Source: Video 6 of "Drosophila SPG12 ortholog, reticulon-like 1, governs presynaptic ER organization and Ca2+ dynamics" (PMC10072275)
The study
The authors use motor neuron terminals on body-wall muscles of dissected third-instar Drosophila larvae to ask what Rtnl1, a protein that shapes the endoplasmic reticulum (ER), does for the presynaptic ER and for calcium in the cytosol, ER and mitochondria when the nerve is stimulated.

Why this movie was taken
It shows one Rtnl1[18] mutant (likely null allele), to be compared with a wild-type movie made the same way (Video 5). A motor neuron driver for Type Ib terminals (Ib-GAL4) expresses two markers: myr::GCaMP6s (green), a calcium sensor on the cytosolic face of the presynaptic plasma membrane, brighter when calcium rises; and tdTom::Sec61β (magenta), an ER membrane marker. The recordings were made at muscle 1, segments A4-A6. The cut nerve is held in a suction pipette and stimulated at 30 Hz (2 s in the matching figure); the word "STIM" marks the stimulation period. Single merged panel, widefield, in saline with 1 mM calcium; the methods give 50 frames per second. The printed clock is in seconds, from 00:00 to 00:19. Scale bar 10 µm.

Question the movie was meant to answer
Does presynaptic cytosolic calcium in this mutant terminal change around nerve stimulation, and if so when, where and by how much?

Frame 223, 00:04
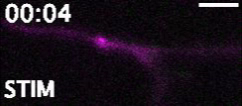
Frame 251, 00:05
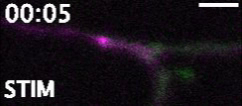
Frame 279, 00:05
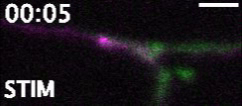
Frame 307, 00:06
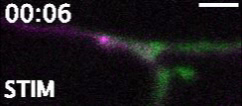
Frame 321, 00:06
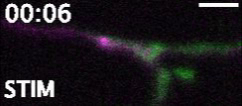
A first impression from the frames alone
This mutant terminal's calcium signal rises more slowly yet decays faster than in the wild-type movie, which smaller calcium entry could explain alone. Frames: myr::GCaMP6s leaves its noise about 0.1 s into the train, reaches half its rise at about 0.7 s, crests near 1.8 s and halves about one second after the crest. The earlier notes put the wild-type movie at about 0.36 s to half-rise, much brighter, and about twice as long to halve. Knowledge: GCaMP6s binds calcium cooperatively, so small loads sit on the steep foot of its curve. A lower load should then look late to rise and quick to fall, while a high load near saturation rises early and stays bright. Inference: reduced entry per spike, or stronger fast buffering, could give the weak, slow-rising and fast-falling signal together, with no change in pumps. Faster extrusion would also lower the crest and speed the fall, but should bring an earlier plateau, not a later half-rise. Less sensor alone should dim the signal without changing its shape, except that less sensor also means less calcium buffering. One terminal per genotype cannot decide.

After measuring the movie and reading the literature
Mutant nerve calcium rises slower, falls faster
In one mutant fly nerve terminal the calcium signal climbs about twice as slowly and fades about twice as fast as in one normal terminal; weaker calcium entry explains the slow climb, but whether it explains all of the fast fade is unsettled.

When the motor nerve fires at 30 Hz, calcium in the wild-type terminal jumps up, flattens within a second and lingers. In the Rtnl1 mutant terminal it climbs throughout the train and then drops. The first reader's numbers hold, for one terminal of each genotype: half-rise 0.65-0.68 s in 4 of 4 mutant regions against 0.29-0.36 s in 8 of 8 wild-type regions; half-fall 0.80-1.04 s against 1.64-2.24 s. Noise, drift, focus, saturation and clock differences do not account for it.

The reader proposed that smaller calcium entry alone could give both features. The decisive experiment, wild type matched by lower external calcium, does not exist in this paper. The nearest substitute is in Fig. S10A: wild type driven at 10 Hz crests near the mutant at 30 Hz. It also ramps slowly, so low load explains the slow rise, as independent work on wild-type Ib terminals supports.

The fall is less settled. In mean traces the matched wild type takes about 1.57 s to halve and the mutant about 1.04 s. At 50 Hz, with a crest above that of the matched wild type, the mutant's per-larva mean is 1.05 s. In the movies, wild type at 45% of its crest still needs 1.64-2.16 s to halve. Elsewhere, external calcium barely altered decay.

Against this, the paper's per-larva mean at 30 Hz is about 1.7 s, no shorter than the matched wild type, and only 1 of 4 frequencies separates clearly. Type Is terminals show no excess speed at matched crest. One shared clearance rate fits the half-times nearly as well as two, though it misses the slow wild-type tail. Triple ER-shaping mutants had normal cytosolic decay. A few mutant traces with late humps, slow tails or no response may widen the 30 Hz mean, but I could not refit individual larvae.

Thus seen: a slow rise and fast fall in this terminal, echoed in published mean traces. Inferred, at about 55%: the fall is faster than load alone predicts. Untested: the cause. In Type Is the authors attributed faster recovery to the Rtnl1[18] chromosome rather than to Rtnl1, and Ib terminals lack that control. Lower sensor expression is also open.

The source plots the pattern and reports faster full recovery, yet states that dynamics are unaffected. What remains is a modest rereading of its traces: the slow rise is ordinary, and the fast fall needs an amplitude-matched test with transheterozygotes and rescue.

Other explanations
A. Load alone (smaller entry, sensor nonlinearity, identical clearance): about 30%. For: the rise; shared-clearance fits of the half-times, e.g. 0.68/1.13 s for the mutant; wild-type half-recovery lengthens with frequency, about 1.3 to 2.85 s; S10C at 30 Hz and Type Is show no excess speed at matched crest. Against: S10C at 50 Hz, mean traces at 30 Hz, and the level-matched movie decay. Clearance that slows after heavy load and stays slow would help this rival.

B. Stock or background effect rather than Rtnl1 loss: a sub-case of the best explanation that I cannot separate. In Type Is, faster recovery was seen only in homozygous Rtnl1[18], not in Rtnl1[18]/Rtnl1[1]; the authors blame homozygosity of that chromosome. No Ib transheterozygote kinetics are shown.

C. Less sensor, so less added buffering: also a possible source of the extra speed. For: resting green is lower in the mutant movie (3-6 vs 8-15). Against: display scaling unknown; the paper reports unchanged resting fluorescence; less buffer alone should raise the crest.

D. Stronger fast buffering: unlikely, as it should slow decay (inference).

E. Display gamma or clipping: not the main cause, since the plotted dF/F mean traces give the same half-times. Gamma itself could not be measured.

F. Drift, defocus, bleaching: not the main cause.

G. Different kind of field (mutant thin branches, wild type boutons): minor. The mutant patch (1.04 s) is slower than its branches (0.80-0.84 s) but faster than 8 of 8 wild-type ROIs.

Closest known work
PMC10072275 (source, opened): nearest. It plots the same traces and reports faster full recovery, but says dynamics are unaffected. Left as new: only the amplitude-matched reading of its traces.

PMC5818553 (Xing and Wu 2018, opened): wild-type Type Ib, GCaMP1.3. Lower external calcium doubles half-rise but leaves half-decay nearly unchanged; PMCA inhibition by high pH slows decay. Same: low entry gives slow rise. Differs: another sensor, 0.1-0.5 mM calcium, no Rtnl1.

PMC7438849 (2020, same laboratory's ER sensor paper, opened): Rtnl1/ReepA/ReepB triple mutants, muscle 1 Ib, jRCaMP1b: cytosolic amplitude and half-decay at 40 Hz unchanged. This speaks against a general clearance effect of losing ER-shaping proteins.

Abstracts only: PMC4282566 (PMCA inhibitor slows calcium recovery in fly boutons); PMC7837115 (more axonal ER, more transmission).

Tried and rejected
Saturation, drift, focus, bleaching, time-base mismatch and brightness bias were checked and do not produce the difference. Models: 8 fits with free Hill exponent and off-rate, then 12 with fixed values. Residuals did not separate shared from separate clearance in most pairs; the 8 free fits all ended with the off-rate at its bound, and several with the Hill exponent at its bound, so fitted constants carry no weight. Searches gave no title or opening on faster presynaptic calcium clearance in reticulon mutants. My earlier stronger wording, that load alone probably fails, was narrowed because S10C at 30 Hz and the Type Is data go against it.

